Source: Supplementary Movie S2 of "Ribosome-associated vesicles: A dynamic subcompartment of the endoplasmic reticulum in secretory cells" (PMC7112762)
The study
The authors combine live-cell light microscopy with cryo-electron tomography to examine how the endoplasmic reticulum (ER) is organised in secretory cells, including INS-1E cells, an insulin-secreting line derived from rat pancreatic beta-cells.

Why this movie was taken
It is part of the basic live description of the ER in these cells. An INS-1E cell, transfected 14 to 18 h earlier, expresses mNeon-KDEL, a green fluorescent protein sent to and retained in the ER lumen, shown here in grey (brighter means more marker). No drug treatment is described. Imaging is by HiLo microscopy, a tilted laser beam that lights only about the lowest 0.5 µm of the cell, at 37°C; images were deconvolved. Single panel. The printed clock runs from 0 to 60.6 s. The stated camera rate is 10 frames per second, but only about half of the file's frames are distinct. A scale bar is drawn but its length is not given in the frames or the available text. The movie was identified from its number and the text; the detailed caption was not available.

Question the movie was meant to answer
How is the ER marker distributed near the bottom of the cell, and what, if anything, changes over about one minute?

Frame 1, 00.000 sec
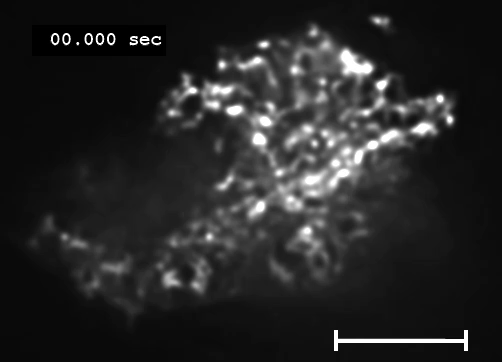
The ER of this INS-1E cell is one membrane-bounded compartment in which proinsulin folds before export to the Golgi and packing into secretory granules. mNeon-KDEL fills its lumen; in cells generally, KDEL receptors return escaped protein from the early Golgi, so brightness reports roughly how much marker-filled lumen lies at each spot. In most animal cells, the peripheral ER is a network of tubules and sheets, pulled and remodelled along microtubules, with luminal proteins spreading through it within seconds to minutes. The movie asks how this lumen is arranged near the cell base, and whether it stays put over a minute.

At the start the lumen is strikingly uneven. Faint, thin strands, probably tubules, form loops around marker-free spaces that other organelles may occupy, while round or elongated swellings several times brighter sit on or between them. One run lines up like beads along a cell process, and a large bright patch lies near the cell edge. The swellings could be dilated lumen, small sheets or tubules tipped on end, or spots of concentrated marker; light microscopy cannot separate these. Some seem isolated, but their connections may be too thin to see or may run above the lit layer, which could also explain the dim regions. A single frame cannot show whether the lumen is continuous.

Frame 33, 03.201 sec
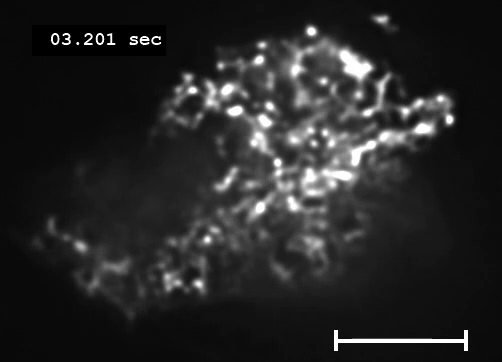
The ER is redistributing its luminal content within seconds, while much of its overall layout holds. Along the beaded run, separate swellings near the cell centre join by about 1 s into a short bar, which lengthens by 3 s. A round swelling at the base of the process draws out into a thin, branched strand, suggesting that it was part of a tubule rather than a detached vesicle. One bright spot in the dim lower lobe fades by 1.2 s, another at the upper cell edge becomes round and bright, and a swelling on the opposite side of the network spreads and dims near the end. The large edge patch and several loops persist, so whole-cell drift or bleaching cannot explain these local, opposite changes.

Probably tubules widen and narrow locally, passing marker to their neighbours, while motors or the cytoskeleton tug on the membrane. Movement into or out of the thin lit layer could also make spots appear or fade, and merged brightness does not prove membrane fusion.

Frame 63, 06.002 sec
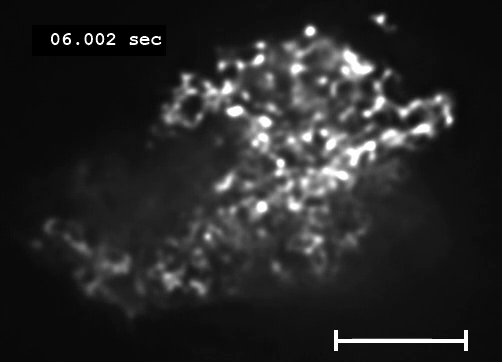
The ER keeps shifting its lumen between swollen and thin segments, and some changes reverse within seconds. West of the network's centre, beside the dim region, two adjoining swellings merge into one bright body by 4.8 s, then resolve into two again by 6 s, so swellings here look like passing states of a tubule. In the strand drawn out earlier at the base of the process, marker gathers in the lower half by 5.4 s, then lies just above the foot swelling and joins it. At the process tip, separate beads become a nearly continuous strand, which supports a connected lumen there.

Near the centre, a cluster of small spots gives way to fewer, brighter ones. Even the large edge patch narrows and partly sets off a round lobe, so its position persists but its shape does not.

Local constriction and relaxation of tubules, pushing contents along, would fit; membrane sliding or tilting through the lit layer could produce the same changes.

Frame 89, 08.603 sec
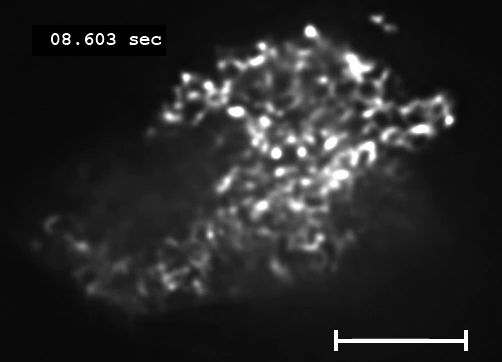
The ER now gathers lumen into compact bodies that shift position, while opening or thinning links elsewhere. Near the network's centre, one swelling rounds up and moves away from the smaller spot beside it. A faint neighbour does more than brighten: between about 6.2 and 7.8 s it travels roughly two of its own widths as it becomes a second round body, then dims slightly by the end. The two stay separate, with no visible strand between them, so a small separate carrier fits as well as a swelling sliding along a tubule too thin to detect.

The loop on the side opposite the process loses one wall from about 7 s and ends as several beads, so it no longer encloses its marker-free space. Along the process, the run separates into arched pieces, and the near-continuous tip strand gathers into a bead, so that continuity was brief. The edge patch reabsorbs the lobe it had set off, another reversal.

Tubule constriction may be squeezing content into neighbouring segments, but the travelling body needs membrane or lumen to move over distance. A lost wall could mean emptying, tilting out of the lit layer or true breakage, which these frames cannot distinguish.

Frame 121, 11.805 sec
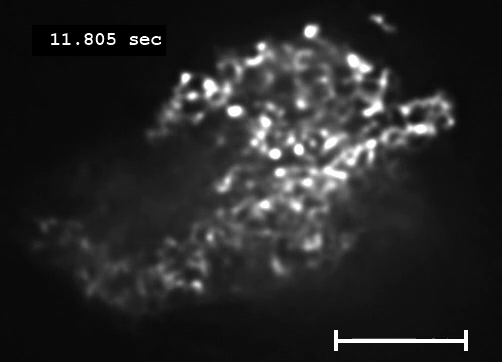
The ER now draws lumen out of several swellings into narrower, joined segments, while other swellings hold. At the base of the process, a thick bright swelling slims from about 10 s into a narrow bar that meets a neighbouring strand at a sharp angle. The arched pieces beside it straighten into a more continuous run, and the bright bead at the process tip dims as the loop there becomes more evenly outlined, so the earlier separation was partly temporary. Near the start of the process, a compact spot lengthens into a branched strand. The edge patch instead narrows into a bar, then pinches into two unequal lobes.

The two central round swellings stay bright and distinct, shifting only slightly, so not every swelling is as fleeting as the earlier merging pair. Some junctions or dilations are probably more stable, while neighbouring tubules empty, refill or are pulled taut. The far lower loop fades, but it may simply have left the lit layer.

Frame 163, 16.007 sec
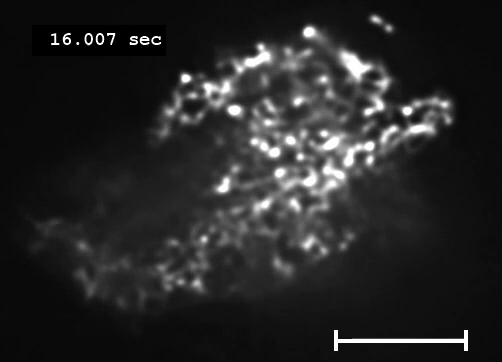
The ER empties one of its two central round swellings without any neighbour visibly gaining as much. That swelling fades abruptly between about 13.2 and 13.8 s. The small spot beside it looks rounder afterwards, but its gain is only a small fraction of what the lost swelling held, and a faint spot returns close to the lost site by 16 s. My earlier suggestion that both were stable therefore holds for only one of them.

Elsewhere, the edge patch's lobes rejoin, and it broadens into its thickest mass from about 13.8 s. In the upper network opposite the process, a bright swelling shrinks into the wall of an open loop. Below the centre, thin, nearly straight strands become clearer, while a swelling beside them enlarges and curves. A few round swellings, including one at the dim region's border, barely change.

The sudden loss could be lumen squeezed out into many thin tubules, where it would be hard to see, or the swelling tilting or rising out of the lit layer; the mismatch between loss and gain does not favour a simple handover to the next swelling. The straight strands may be tubules under tension along microtubules, which are not labelled.

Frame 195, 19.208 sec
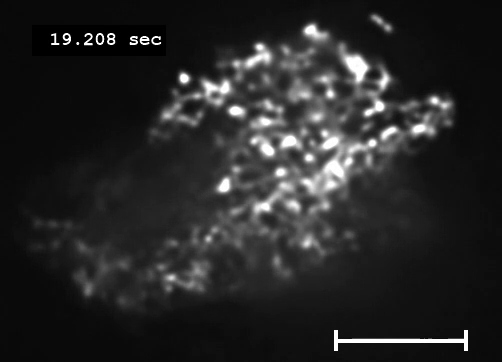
The ER again pools lumen from small swellings into larger ones, and some of this persists. Left of the network's centre, two adjoining swellings from a row of beads fuse in outline within about 1 s into one oblong body that lasts to the end, unlike the earlier pair that parted again. The swelling beside it stretches toward a smaller spot, draws back, then broadens, as a deformable tubule segment might.

Along the process, a compact swelling on the upper arm vanishes abruptly between about 17.0 and 17.6 s, and the tip then brightens. Marker could have been pushed tipward, but no moving pulse is seen. At the process base, the thick bar thins while a body nearer the centre enlarges from about 18 s, and the straight strands lose definition, so any tension on them was probably brief.

High in the network, a spot gives way to a dim, broad patch, perhaps a small sheet or lumen just above the lit layer. The edge patch and several round swellings hold their places, so remodelling stays local.

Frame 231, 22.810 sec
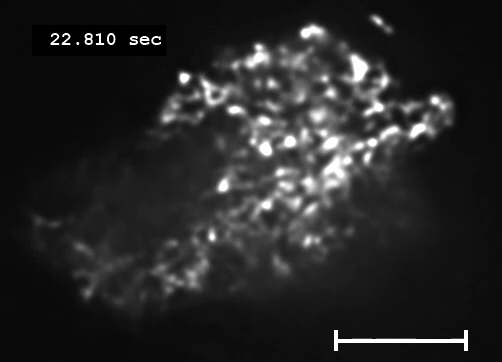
The ER reshapes its swellings into rounder bodies, strands and loops, with new evidence that some swellings sit on tubules. The oblong body formed by the earlier merger rounds up by about 21 s without parting, and its neighbour, after arching, becomes compact by 22.2 s. A small spot nearby draws out into a short strand at 21.0–21.6 s, leaving its original site dim as signal gathers at the other end, which resembles content moving along a tubule or the tubule itself sliding.

From about 20.4 s, the thick body near the process base opens into a ring around a dim centre, then becomes a branched strand by the end. It may be a small sheet giving way to tubules, or overlapping tubules shifting through the lit layer.

The long-lived swelling at the dim region's border now shows a clearer thin strand toward the centre. A tubule probably anchors it in the network, so stable position need not mean isolation.

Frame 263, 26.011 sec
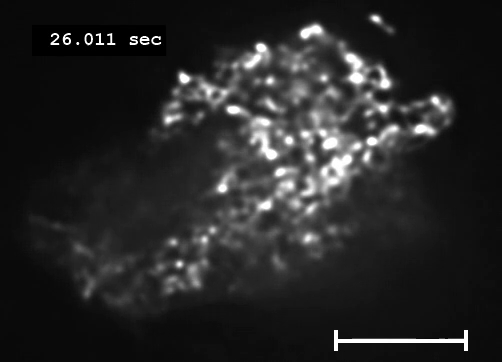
The ER draws lumen out of swollen bodies into linked strands and loops, giving the clearest sign yet that a swelling is part of a tubule. The body formed by the earlier merger elongates at about 23.4 s, becomes a teardrop by 24.4 s, and ends as a bent strand running from a neighbouring swelling to a bright terminal knob. The round swelling beside it, one of the longer-lived ones, shrinks from about 24.4 s to a small dot, so holding position does not mean holding content.

The edge patch narrows to a bar by 24.4 s, then pinches into two lobes by 26 s, repeating its earlier cycle. The thick body near the process base reopens into a ring lasting over a second; this recurrence suggests a loop there whose walls swell and thin, though a small sheet with a gap would look similar. A thin curved strand also appears in the upper network.

Swellings probably empty into adjoining tubules as these stretch or constrict, but loss of lumen above the lit layer could also shrink them.

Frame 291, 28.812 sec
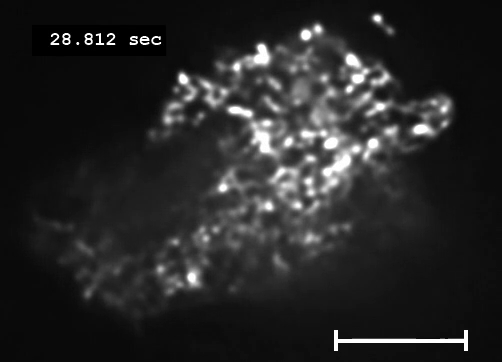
The ER reverses several of its earlier shape changes, so lumen or membrane seems to move back and forth within the network. The bent strand with a terminal knob shortens from about 26.6 s and ends as one thick, compact body, as if its contents or the tubule itself had drawn back. Its small round neighbour regains an elongated, brighter outline by 27.4 s. The ring near the process base closes into an oblique bar.

The edge patch goes from joined lobes to two separate spots: its lower lobe enlarges beside the neighbouring loop, then sheds smaller spots as it parts from the upper one.

Other changes are abrupt. A spot high in the network brightens by 28.2 s and is gone by 28.8 s. In the dim lower lobe a swelling flares from about 28.2 s and is bright by 28.8 s.

Such sub-second pulses fit local squeezing of tubules, although membrane briefly crossing the lit layer could flash similarly. A second swelling at the dim region's border, nearer the upper edge than the one with the thin strand, lengthens into a rod toward its neighbour, more like a stretched tubule than an isolated vesicle.

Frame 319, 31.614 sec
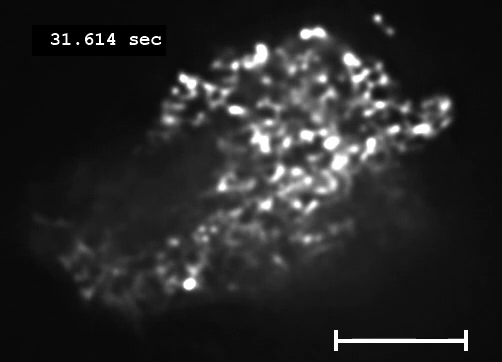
The ER again gathers extended segments into compact swellings, while neighbouring lumen spreads into strands. Left of the network's centre, a bright rod shortens to an oval, mostly after 30.6 s, and the oblique bar near the process base contracts to a rounded body by the end. Just above the centre, a paired swelling breaks into a small cluster of dimmer spots by about 29.6 s, re-forms by 30.2 s and ends compact. The total signal at that site dips only slightly, so the lumen was reshaped there rather than drained and refilled.

Below the centre, a thin link appears above a branched segment from about 30.2 s; by the end that segment is a short rod, and the beads beside it have given way to a straight strand and a hook. The edge patch's two spots rejoin through a thin neck, which supports a persistent connection between them, and a pair of spots at the peak of the upper edge also joins into a dumbbell.

The flare in the dim lower lobe was not a brief pulse: it slides along the wall of a loop, rounds up by 29.4 s and stays bright. Content probably drains into locally relaxed segments, though tubules retracting or tilting within the lit layer would also look compact.

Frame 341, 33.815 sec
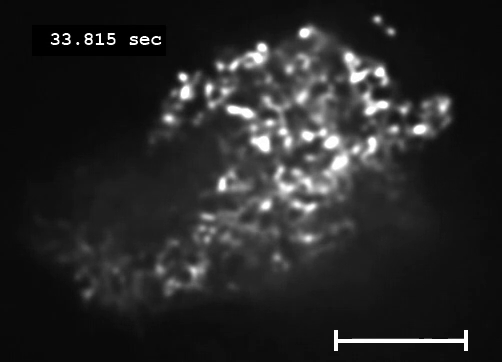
The ER loses one of its brightest swellings in the dim lower lobe. The round body there, bright since its flare, shrinks from about 32.6 s, slides along the wall of its loop, and is gone by 33.8 s. The strands of that loop brighten slightly, but they gain only a fraction of the signal the swelling gives up, so draining into the loop explains part of the loss at most. The rest may have spread into tubules outside the lobe, or risen or tilted out of the lit layer.

Other segments lengthen or join. Left of the network's centre, the oval that had contracted from a rod stretches back into one from about 32.2 s, another reversal. Below the centre, the short rod and its neighbouring bead link into a curved bar, while an oblique strand above gives way to small loops. Near the centre, a thin branched strand sharpens into what looks like a three-way tubule junction.

The dumbbell at the peak of the upper edge fades to a single lobe. The edge patch instead keeps both lobes, joined in an angular shape, though its upper lobe thins. Several central swellings hold their places.

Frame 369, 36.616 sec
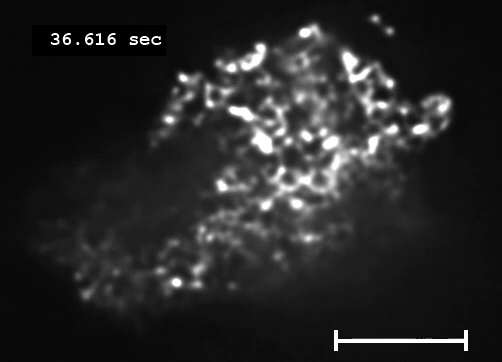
The ER now opens crowded lumen into a loop network, with content apparently spreading from swellings into the loop walls. Below the centre, irregular bright segments resolve by about 35.2–35.8 s into two adjoining rings sharing a bright junction. The thick body toward the process base slims into a strand that forms part of one ring's wall, so that swelling probably belonged to a tubule. The marker-free spaces inside could hold other organelles, which are unlabelled.

The three-way junction near the centre supports this: one arm thickens into a bright curved rod by 35.2 s, then thins again, as if lumen filled and left a lasting tubule. On the upper edge toward the process, a round swelling slides along the rim of a loop, settling on its far side by about 36.4 s and leaving a thin arch where it had been. The swelling moves while the strand it follows stays visible, as content or a dilation travelling along a tubule would.

Other segments gather content. The curved bar below the rings contracts to a round body by 36.2 s. In the dim lower lobe a compact swelling flares between 35.2 and 35.8 s, on the same loop as the earlier one but about one swelling-width further along its wall; the first site stays dim. A neighbouring stretch of the loop is filling, although tubules shifting through the lit layer remain possible.

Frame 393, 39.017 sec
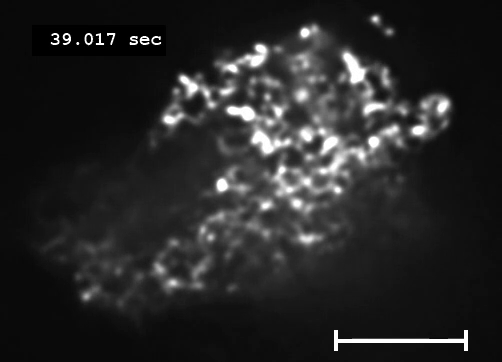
The ER drains the second swelling in the dim lower lobe, as it had the first one nearby. The swelling stays compact until about 37.4 s, then dims, and by 39 s only a small spot is left on the loop's wall. Two neighbouring stretches of one loop have now filled and emptied within about ten seconds, which fits lumen or a dilation shifting along a tubule, although movement out of the lit layer is not excluded.

The two rings below the centre keep their layout while their bright points change: the shared junction thickens by 37.4 s, the lower wall brightens next, and the walls thin by the end. Lumen is probably redistributed around a lasting tubule frame.

Opposite the process, separate beads become linked strands around a marker-free space from about 37.4 s. A faint arc also appears in the dim region, perhaps a tubule extending or dipping into the lit layer. Left of the centre, a compact body divides into joined lobes and bends, whereas the swelling at the dim region's border rounds up and brightens.

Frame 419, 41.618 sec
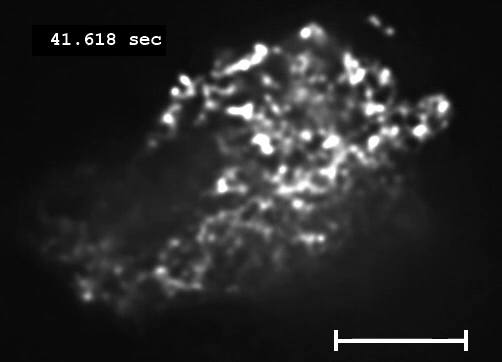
The ER closes one of the two rings below the centre and turns its walls into a thick, continuous strand. From about 39.4 s the ring farther from the process loses its open middle as its lower wall thickens, while the other ring stays open and links to a bright strand running toward the process base. The tubule frame I called lasting therefore holds for only one ring. Its neighbour may have collapsed as tubules slid together, although overlap within the lit layer would look similar.

The swelling at the dim region's border, round and bright at first, shrinks to a teardrop from about 40.2 s as strands beside it become clearer, which fits partial draining into attached tubules. On the upper edge, joined swellings and beads stretch into one tapered rod, mostly after 40.6 s.

A round spot high in the network fades abruptly between 40.6 and 41.2 s. Nearby, a swelling on the outer loop brightens by 41.2 s, but no link between them is visible, so transfer is unproven. Several central swellings barely change.

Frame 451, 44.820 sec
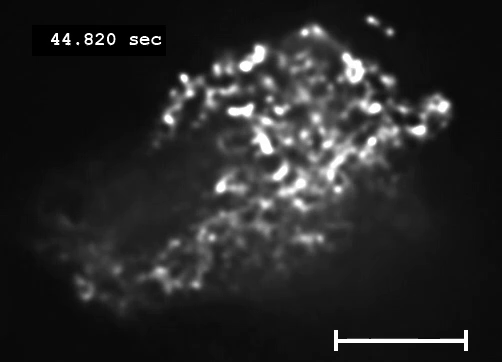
The ER enlarges one central swelling at the expense of its surroundings, then lets it and its neighbour shrink. Of the two, the one farther from the process grows first: a spot lights up beside it from about 42.2 s and merges with it by 43.2 s. The other, nearer the process, begins to shrink over the same second, but the gain is several times the loss seen there, so most of the added content probably came from elsewhere. Both are small by 44.8 s, when a faint spot just above them has brightened. Transfer through short connecting tubules could take part, although tilting within the lit layer could mimic it.

Below the centre, a round spot draws out into a thick oblique rod from about 43.8 s. The remaining ring then loses its closed outline, so neither ring frame lasted. The upper-edge rod opposite the process sheds its tapered tail and contracts into two lobes, leaving separate beads.

On the upper edge toward the process, the long-lived edge patch opens its lower lobe into a small ring after 44.2 s as a thin strand appears along the edge beside it. It may be a tightly curled tubule or a small sheet with a gap. The faint arc in the dim region now looks like a loop and persists, which favours a real tubule.

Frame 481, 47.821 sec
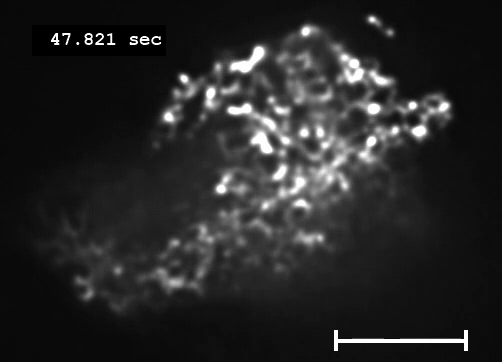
The ER is now linking swellings with visible strands, and a small punctum also moves on its own along the process. From about 46.2 s a strand extends from the two-lobed rod left of the centre. It thickens by 47.4 s and ends as an oblique chain reaching a bead nearer the centre. A tubule probably filled with content or slid into the lit layer.

At the inner side of the process-tip loop, a round spot becomes distinct by about 46.8 s and moves toward the cell body along the upper arm, covering about its own width by the end with a dim gap behind it. It could be a detached carrier or a swelling sliding on a tubule too thin to resolve.

Two central spots, one of them previously faint, become bright and round by 46.8 s and persist, with a faint curved strand below them. The thick oblique rod below the centre also persists, while the bright strand toward the process base thins into branched strands, and a swelling beneath them bends into a small arch.

The small ring on the upper edge toward the process closes by 45.8 s, then breaks into a cluster of beads, so it too was transient. On the same edge opposite the process, the rod's lobes rejoin. Thin strands also sharpen at the far end of the dim lobe, perhaps tubules entering the lit layer.

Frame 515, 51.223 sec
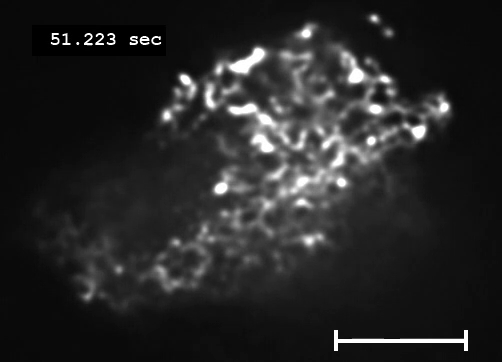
The ER now drains two swellings into a loop, and takes the travelling punctum of the process back into a strand. The two central round spots, which I said had persisted, shrink from about 48.4 s, and by 49.4 s a thin-walled ring encloses a marker-free space there. The ring lasts over a second, then gives way to zigzag strands by the end. Content probably spread along the walls before the tubules shifted, although membrane sliding into the lit layer could look similar.

In the process, the moving punctum reaches the end of a strand on the upper arm by about 48.6 s and fades into it by 49.0 s, as if its content had merged with that tubule; a bead on the lower arm also thins by the end.

Elsewhere lumen gathers. Below the centre, a branched strand gives way to a compact swelling, abruptly between about 49.0 and 49.4 s, which then stays. On the upper edge toward the process, the edge patch's clustered beads coalesce into one body by 50.2 s, without proving membrane fusion.

On the upper edge opposite the process, the thick rod pinches into two lobes at about 49 s and rejoins by 50.2 s, as it had before. A clearer ring also forms in the dim lower lobe.

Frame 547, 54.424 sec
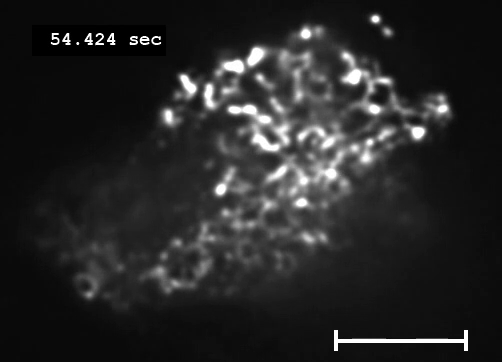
The ER rebuilds a loop at its centre soon after losing one. By 51.8 s the zigzag strands there give way to a ring with two thick walls around a faint spot, and by the end it opens on one side into an arch. Return to nearly the same place suggests a tubule loop that refills, or slides back into the lit layer, rather than new membrane.

Beside it, a two-lobed swelling stretches into a curved rod by 51.8 s that lasts and ends joined to branched strands, as if its lumen had spread along a tubule. The swelling at the dim region's border grows a tapered tail from about 52.8 s, more evidence that it sits on a tubule. An arc at the far end of the dim lobe closes into a small ring.

Elsewhere lumen separates: the thick rod on the upper edge opposite the process keeps its dumbbell shape until 53.8 s, then splits abruptly into two bodies with a dark gap, as a spot just inside the network brightens beside it. The neck may have emptied, or the membrane may have parted. A round spot below the centre fades by 52.2 s and returns by 53.4 s, another local drain and refill, unless it briefly left the layer.

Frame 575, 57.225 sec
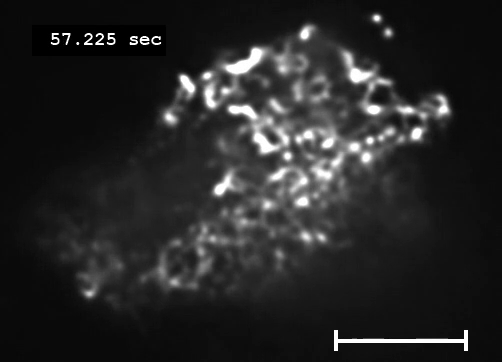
The ER rejoins a divided swelling, then releases a round bead that travels away from it. On the upper edge opposite the process, the thick rod's two bodies reconnect by 55.0 s, just as a spot from inside the network streaks up and merges with them. A bulge moves along the rod toward its far end, which lengthens into a chain, and by about 56.4 s a bead parts from it. The bead stays bright, moves about its own width toward the next swelling by the end with dark gaps on both sides, and leaves one thick curved bar behind. Rejoining within a second suits a narrow, emptied neck, but the bead behaves like a separate carrier, or like a swelling sliding on a tubule too thin to see.

Along the lower arm of the process, a strand resolves into a row of beads by about 55.8 s that persists, and the central arch thins, ending as two round spots. In other cells, super-resolution imaging finds discrete puncta of luminal marker along continuous tubules (PMC6742417), so beading need not mean breakage.

Left of the centre, two beads join into a rod, which bends toward a third as that one fades after 56.6 s, probably merging contents. The curved rod below it becomes one thick wall of a loop. Two faint rings sharpen high in the network, while the small ring at the dim lobe's far end opens, so that loop was brief.

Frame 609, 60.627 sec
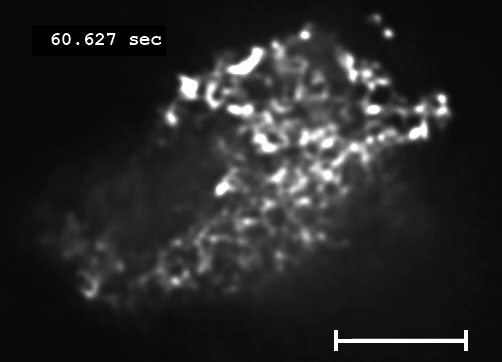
The ER ends the minute still passing lumen between swellings and strands inside a layout that broadly persists. On the upper edge opposite the process, the travelling bead reaches the next swelling, a narrow rod, and joins it at about 57.6–57.8 s, turning it into a thick, angular body that stays. Lumen has thus moved from one swelling to another across a visible gap, as a small carrier would do, though a very thin tubule underneath is not excluded and merged brightness does not prove membrane fusion. The swelling it left keeps its curved shape. Left of the centre, the bent rod retracts from the loop below it and ends as two joined lobes.

In the process, the tip loop separates into two beads by 59.0 s, while a swelling on the lower arm links by a short strand toward the upper arm, then thickens. The row of beads behind it persists to the end, its gaps only partly filled. On the upper edge near the process, the edge patch divides into beads.

Over the minute, sites refilled, loops reformed and swellings repeatedly drew out into strands, which favours a largely connected network for many of them. At least two round bodies instead moved as units, so some separate carriers are possible. What drives the changes, and how much is membrane crossing the lit layer, remains unresolved.

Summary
The ER of this INS-1E cell keeps secretory proteins in a membrane-bounded lumen, reported here by mNeon-KDEL. Near the cell base, the lumen forms round or elongated swellings among fainter strands and loops. Its broad layout lasts the minute, and total signal stays nearly constant, while local shape changes within seconds. Swellings merge and part again (4.8–6.0 s), draw out into a bent strand (23.4–26.0 s), and retract into a compact body by 28.8 s. In the dim lower lobe, one swelling brightens from 28.2 s and empties by 33.8 s; a second, a swelling-width along the same loop, fills by 35.8 s and drains to a small spot by 39.0 s. Loops form below the centre at 35.2–35.8 s but lose their outlines by 44.8 s. Another appears at the centre at 49.4 s and returns at 51.8 s. Some bodies also travel: a punctum moves along the process from 46.8 s and fades into a strand by 49.0 s, and a bead leaves one upper-edge swelling at about 56.4 s and joins the next at 57.6–57.8 s. Swellings drawing out into strands suggest that many belong to tubules; the travelling bodies show that separate carriers must also be considered. Motor pulling, flow within tubules and movement through the thin lit layer could all contribute. Squeezing of tubules alone is a weak candidate for driving flow: a physical model of contracting ER found tubule pinching insufficient, and only fast peripheral-sheet contractions adequate (PMC11643642).

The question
The movie answers the question partly. It clearly shows an uneven distribution: bright puncta and short rods, many along the upper edge and in the process, lie among dimmer strands and loops, and one large area stays marker-poor. It also clearly shows change. The fine pattern is almost unchanged over 0.2 s (correlation 0.99) but falls to about 0.95 over 2 s and 0.69 over the minute, whereas the coarse layout stays at about 0.90. Along the upper edge, the patch near the process loses about half its bright area, while the swellings opposite the process grow at least fourfold. The movie does not show whether every punctum is connected. It also cannot separate flow from membrane movement out of the lit layer: when bright swellings vanish, their visible neighbours gain much less than was lost.

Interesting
1. A round bead detaches from one swelling, crosses about two of its own widths in some 1.3 s with dark gaps on both sides, and merges with another; a second punctum makes a similar trip in the process. They could be ER-derived vesicles or swellings sliding on unresolved tubules; in other cells luminal marker forms discrete puncta along continuous tubules (PMC6742417). My confidence is high for the movement, low for detachment. Photobleaching the source, a membrane marker and correlative cryo-tomography would test for a connection.

2. Two small spots beyond the upper edge begin as one short body, draw out by 12–18 s into a faintly bridged pair, and stay apart from the main network. They look more like one thin strand than two vesicles, perhaps ER in a thin process or part of a neighbouring cell. My confidence is high for the persistence, moderate for the bridge, low for identity. A plasma-membrane marker would test this.

3. Two neighbouring stretches of one loop in the dim lower lobe fill and drain in turn. This could be lumen or a dilation shifting along a tubule. My confidence is high for the sequence, low for the mechanism. Fast volumetric imaging with luminal and membrane markers, plus local photoactivation, could separate flow from tilting.

4. Two swellings at the dim region's border stay in place for most or all of the minute, although their size and tails change. They may be anchored, perhaps at an organelle contact or the cytoskeleton. My confidence is high for position, low for anchoring. Labelling microtubules, mitochondria and plasma-membrane contacts, then depolymerising microtubules, would test this.

